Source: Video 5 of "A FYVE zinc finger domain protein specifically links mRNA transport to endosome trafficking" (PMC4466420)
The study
The authors look for factors that could connect mRNAs and their binding proteins to endosomes, which travel along microtubules in hyphae. They study Upa1, a protein with a predicted lipid-binding FYVE domain, using deletions, interaction tests and live imaging.

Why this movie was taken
It is part of the description of where Upa1 is in hyphae and whether its behaviour depends on the microtubule transport machinery. The strain is AB33upa1-Gfp/kin3Δ: Upa1 is fused to green fluorescent protein at its own locus, and the gene for Kin3, a kinesin-3 motor that carries endosomes towards microtubule plus-ends, is deleted. Strain AB33 forms hyphae when its nitrogen source is switched. Single panel, one fluorescence channel, shown inverted, so darker means more Upa1-Gfp. 150 frames, 200 ms exposure each; the printed clock, in seconds, runs from 0 to 29.8. Scale bar 10 µm.

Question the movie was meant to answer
Where is the Upa1-Gfp signal in a hypha without Kin3, and does it move, and if so how?

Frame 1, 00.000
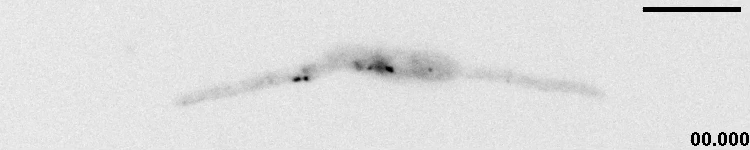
Upa1-Gfp in this cell is gathered into a few aggregates rather than spread along the hypha as many separate carriers. The darkest cluster lies in the swollen middle, probably the original yeast-like cell body. A close pair of spots sits near the base of one thin arm, and a small, faint spot lies elsewhere in the body. Both arms hold only a few faint specks, two of them about 10 µm behind the tips, one in each arm, over weak signal that is probably cytosolic Upa1 plus some autofluorescence.

Upa1's FYVE domain is predicted to bind PI3P, a lipid of early endosomes. In wild-type hyphae, these endosomes shuttle over long distances on microtubules, carried by Kin3 towards plus-ends and by dynein towards minus-ends, and the RNA-binding protein Rrm4 and its mRNAs move with them. If Upa1 rides the same endosomes, removing Kin3 should leave dynein unopposed and strand Upa1 near minus-ends. In other U. maydis hyphae, microtubules are unipolar near the cell ends and mixed in polarity near the centre [PMC5476193], so minus-ends should lie away from the tips. The central clusters fit that idea, although microtubules are not labelled and clumped protein could look similar.

The cell has also grown from both ends, over about 45 µm in total; other U. maydis strains with impaired microtubule-dependent transport often form such bipolar hyphae. One frame cannot show motility, so the next test is whether these clusters stay put or shuttle.

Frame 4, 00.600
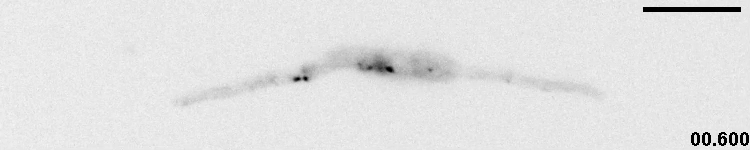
Upa1-Gfp stays where it was: over these 0.6 s the dense central aggregate, the paired spots at the base of one arm and the small spot in the body all hold their positions. A faint speck in the opposite arm does too, and no carrier runs out along either arm. The interval is short but informative, because early endosomes in wild-type hyphae typically travel at about 2 µm/s and would have covered roughly 1 µm, a shift large enough to see here.

The weaker patch at the edge of the central cluster fades and changes outline slightly, without a clear direction. That could be loosely held endosomes jostling or drifting out of focus, rather than motor-driven transport.

Stalling fits loss of Kin3: dynein may already have carried endosomes as far as their microtubules allow, leaving nothing to take them back out. Immobile protein clumps would look equally still, and rarer runs could yet appear.

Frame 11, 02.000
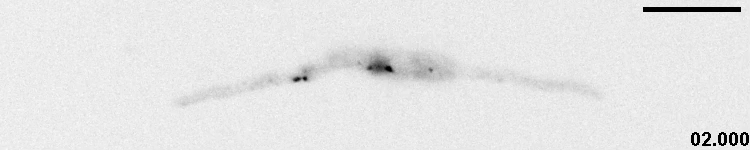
A faint Upa1-Gfp carrier starts to run inward. The speck in the arm opposite the paired spots holds still until about 1.5 s, then moves roughly 0.8 µm towards the cell body by 2.0 s, at about 1.4 µm/s. In other U. maydis hyphae, microtubules near the cell ends are unipolar [PMC5476193]; if their plus-ends face this tip, inward movement is dynein's direction, and dynein should still work without Kin3. Neither motor nor track is labelled here.

The weak, granular patch on the outer side of the central aggregate loses most of its signal by about 1.6 s, leaving only a faint speck. As it starts to fade, the neighbouring dense focus becomes stronger, so loosely attached endosomes were probably drawn into the cluster, although some could have left focus. General bleaching is much too slow to explain the loss. No discrete carrier can be followed across this short gap, so the motor is again a guess.

The two dense foci of the aggregate, about 2 µm apart, the paired spots at the arm base and the small body spot remain in place, and no carrier moves outward. Most Upa1 is parked, but what moves goes inward, as expected when Kin3 is missing and dynein remains.

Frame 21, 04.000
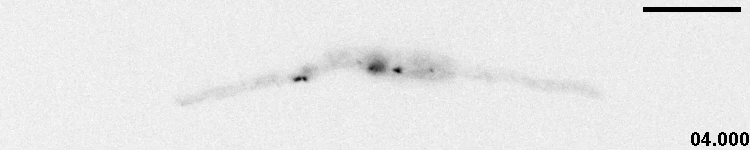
One compact Upa1-Gfp focus detaches from the edge of the central aggregate and moves along the cell body, away from the aggregate and towards the small body spot. It barely shifts at first, then advances steadily without reversing, and by 4.0 s a clear gap separates it from the aggregate. The total is about 0.9 µm, roughly 0.5 µm/s. The body spot, the rest of the aggregate and the pair at the arm base stay in place, so the whole cell is not drifting.

The steady direction argues against random jostling, and shows that this material is not permanently locked in the clump. Kin3 cannot be responsible: dynein on a microtubule of suitable polarity, another motor, or a moving microtubule carrying the cargo are all possible. The move is slow compared with typical wild-type endosomes.

Meanwhile the faint carrier in the opposite arm continues inward for nearly another 1 µm and becomes lost in the arm's diffuse signal at about 2.8 s, roughly 1.7 µm from where it started. No carrier moves outward along either arm, so export still appears to be missing.

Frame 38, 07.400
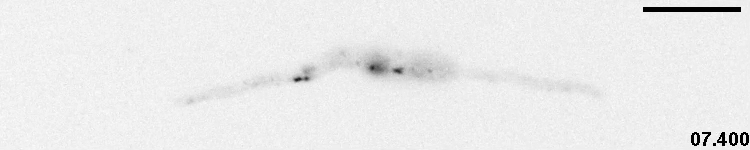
The Upa1-Gfp focus that left the central aggregate has stopped. For 3.4 s it holds its new place in the cell body, with the gap to the aggregate and the distance to the small body spot almost unchanged. At about 2 µm/s, a typical wild-type endosome would have covered nearly 7 µm in this time. The earlier movement therefore looks like a short relocation within the body rather than the start of a long run. The motor may have let go or stalled, the carrier may have been tethered, or a microtubule that was dragging it may have stopped moving.

The focus keeps an uneven, lobed outline, so it may be several clustered endosomes, although they are not resolved. From about 7.0 s, very faint Upa1 signal appears just beyond its leading edge, on the side facing the body spot. This could be a single endosome leaving the cluster or one coming into focus; it is too weak here to tell.

The aggregate core, the body spot and the pair at the arm base stay in place, and no carrier can be followed along either arm. The aggregate and focus dim in step with the whole cell, so bleaching probably explains the loss. Upa1 is still mostly parked, as expected without Kin3.

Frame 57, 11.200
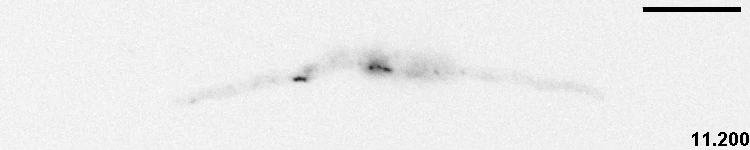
Two Upa1-Gfp movements start from the same place and go in opposite directions. A faint carrier separates from the region of the paused focus, crosses the cell body, meets the small body spot at about 9 s, emerges beyond it by 9.6 s, and has entered the arm opposite the paired spots by 11.2 s. It covers about 5 µm at roughly 1.4 µm/s, close to wild-type speed. The body spot is displaced about 0.6 µm the same way during the encounter, so the two may bind briefly, or exchange places unresolved.

The focus itself goes back the way it came, fastest from about 8.0 to 9.2 s at roughly 0.6–0.7 µm/s, and settles against the aggregate core by about 10 s as a streak, probably several endosomes strung along one track. Its outward move was thus part of a back-and-forth excursion.

Kin3 is missing, so it drives neither movement. In other U. maydis hyphae, microtubule bundles near the cell centre have mixed polarity [PMC5476193], so dynein alone could carry cargo both ways there. Another kinesin is possible; a single sliding microtubule cannot easily explain opposite, simultaneous movements. The arm-base pair closes up into nearly one elongated spot.

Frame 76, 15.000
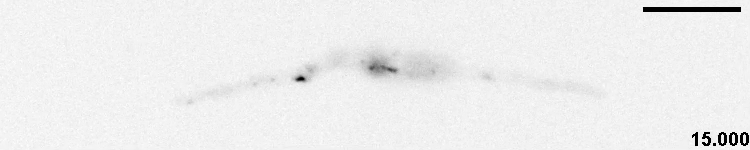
The faint Upa1-Gfp carrier that crossed the cell body continues along the arm towards its tip for another 2.6 µm, speeding up to about 1.8 µm/s between 12.4 and 13.2 s. It stops at about 13.4 s, roughly 12 µm short of the tip, and stays put to 15.0 s. From the paused focus to here the whole run spans about 8 µm in 6 s, so outward transport without Kin3 can be both fast and long, though rare.

Kin3 is missing, so some other force must drive this run. Dynein could do so on microtubules with their minus-ends towards the tip. In other U. maydis hyphae, such mixed bundles occupy the central region and give way to unipolar microtubules near the cell ends [PMC5476193]. A carrier driven only by dynein would have to stop where outward-pointing minus-ends run out, which may explain the halt, but polarity is not shown here. Another kinesin remains possible. The weak signal suggests a single endosome or a very small cluster.

The streak beside the central core creeps outward by about 0.6 µm while the dense focus at the core's far end stays fixed, so the cluster is being drawn out. The arm-base material stays in place and becomes more compact. Most Upa1 remains clustered.

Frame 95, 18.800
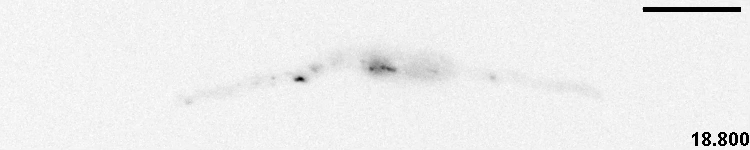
Upa1-Gfp stays mostly parked, with two short moves. In the arm that gained a carrier, the carrier waits until about 17.4 s, creeping back slightly, then steps about 0.7 µm towards the tip by 18.4 s and stops. Moving on in the same direction after a pause of about 4 s suggests that it remained attached to, or close to, the same track. As before, the motor is unknown: dynein on a microtubule oriented minus-end outward, another kinesin or a sliding microtubule could all do this.

Beside the dense material at the base of the other arm, a faint, diffuse Upa1 patch becomes a more compact spot and shifts about 0.5 µm towards the cell body, mainly between 16.2 and 17.6 s. It may be a few endosomes gathering or coming into focus, so motor-driven transport is uncertain here. The dense spot next to it does not move, and the streak at the central core stops extending. Without Kin3, local motility persists, but it does not redistribute the clustered Upa1.

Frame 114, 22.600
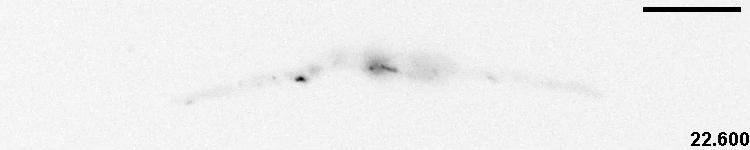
Upa1-Gfp is almost entirely parked over these 3.8 s. The dense spot at the arm base and the central aggregate with its attached streak hold their positions, with only slight changes in the streak's outline. No new carrier can be followed along either arm, although a typical wild-type endosome could have travelled more than 7 µm in this time.

The carrier in the opposite arm slips back about 0.4 µm by 20.0 s, regains part of that by about 21 s, and then stays put. It dims, and between about 21.6 and 22.6 s its signal is drawn out along the arm, more than when it last stopped. It may be a tubulated endosome, or two endosomes too close together to resolve, under tension along the track. Bleaching or a small focus change probably explains the dimming, so it does not show that Upa1 left its carrier. The compact patch beside the arm-base spot also weakens without a visible departure.

The long outward run was therefore one episode followed by a long, restless pause. Without Kin3, the remaining forces move some Upa1-bearing material, but do not sustain the shuttling that would disperse it along the hypha.

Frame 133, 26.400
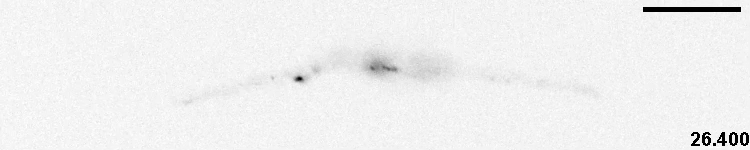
The stopped Upa1-Gfp carrier divides into two. Its signal is stretched along the arm until about 23.4 s, when one part leaves and runs about 2 µm towards the tip at roughly 1.7 µm/s, while the other stays where it was. The moving part stops at about 24.4 s, some 9.5 µm short of the tip, and creeps back about 0.3 µm by 26.4 s. Either one endosome split, or two that had been parked together separated; the movie cannot distinguish these because no membrane is labelled.

This is renewed outward transport without Kin3, again close to wild-type speed. Dynein on a microtubule with its minus-end outward or another kinesin could drive it. One part staying while the other leaves argues against both being dragged by the same sliding microtubule. The new stop lies near where a faint speck sat at the start of the movie, so it may mark the end of a track or a tether, though that is a guess.

Most Upa1 remains parked. The central core and its streak keep their spacing, the weak patch beside the arm-base spot is still there, and the dense arm-base spot shifts at most about 0.2 µm, which could be tethered jitter.

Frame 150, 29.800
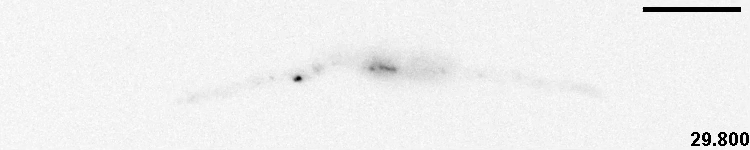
Both Upa1-Gfp carriers in the arm opposite the paired spots turn round and run back towards the cell body. The nearer one leaves at about 26.6 s, covers almost 5 µm at up to about 2 µm/s and enters the body at about 28.7 s. The farther one leaves shortly afterwards and moves inward by nearly 3 µm, still in the arm at the end. If plus-ends face the tip there, as near the ends of other U. maydis hyphae [PMC5476193], this is dynein-like transport, though no motor is labelled. The central core, its streak and the arm-base spot keep their places; most Upa1 remains clustered and nearly still.

Over the whole 30 s, the cell shows a few fast runs in both directions, including one of about 8 µm outward, all in one arm and the body, and none continues into the outer 9 µm of that arm. Kin3 is therefore not needed for every movement, but probably for dense, sustained shuttling and for reaching the tips. Dynein may gather carriers at minus-ends and also move them both ways on mixed-polarity tracks. Without endosome or microtubule markers, this movie alone cannot prove that the clusters are endosomes or that dynein put them there.

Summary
Upa1 has a predicted PI3P-binding FYVE domain, so it probably rides early endosomes. In wild-type hyphae, Kin3 and dynein shuttle these in opposite directions along microtubules. In this kin3Δ cell, which has grown from both ends, Upa1-Gfp is instead concentrated at 0 s in a central aggregate and a pair of spots at one arm base.

Most of this material stays put. One focus leaves the aggregate by 4.0 s, pauses about 0.9 µm away, then returns by about 10 s. A few faint carriers run faster, all in the body and the arm opposite the paired spots. One moves inward about 1.7 µm from 1.5 to 2.8 s. Another leaves the region of the paused focus at about 7.4 s, crosses the body and travels about 8 µm outward by 13.4 s. At about 23.4 s it separates into two; one part runs another 2 µm outward. From about 26.6 s both run back inward, by about 5 and 3 µm. The arm-base pair condenses into one compact spot, and gradual dimming is probably bleaching.

Without Kin3, dynein probably gathers carriers at minus-ends, while rare runs in both directions persist.

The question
Without Kin3, Upa1-Gfp lies mainly in a few clusters in the cell body and at one arm base, over weak, probably cytosolic signal (0 and 29.8 s). Most clusters are stationary or jitter. Movement involves few carriers: a slow out-and-back excursion at about 0.5–0.7 µm/s (4.0 and 11.2 s), and runs at about 1.4–2 µm/s in both directions (7.4 to 15.0 s outward; 26.4 to 29.8 s inward). In the paper's wild-type movie, by contrast, many separate carriers continually cross the hypha at a median of about 1.9 µm/s; with microtubules destabilised by benomyl, spots stay dispersed and do not run. Loss of Kin3 therefore goes with fewer runs and with clustering, rather than slower runs.

The movie answers where Upa1 is and whether it moves clearly for this one cell. It answers how only partly: the remaining motor, the tracks and the endosomal identity of the clusters are not shown.

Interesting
Upa1 can run outward without Kin3, over about 8 µm between 7.4 and 13.4 s. In other hyphae, microtubules have mixed polarity near the centre and are unipolar near the ends [PMC5476193]. Dynein could thus drive outward runs that stop where outward minus-ends end; the outward stops here lie about 9.5–12 µm from the tip. Another kinesin could also do it. I am confident of the movement but not of the cause. Labelled tubulin and plus-end markers, with conditional dynein inactivation, would help separate these.

One parked carrier stretches and becomes two, one staying and one leaving (22.6 to 24.4 s), while the arm-base pair becomes one spot (0 versus 15.0 s). These could be endosome fission and fusion, or separation and clustering of unresolved neighbours. The changes are clear, their nature is a guess. Two-colour endosome markers or electron microscopy could test this.

A faint spot within about 2 µm of the tip of the arm with the paired spots persists through the movie, creeping back about 1 µm between 5 and 11 s. Some Upa1 carriers may remain near tips without Kin3. The spot is real but dim, and its identity is uncertain. Brighter tags and kymographs from many cells would show whether it recurs.

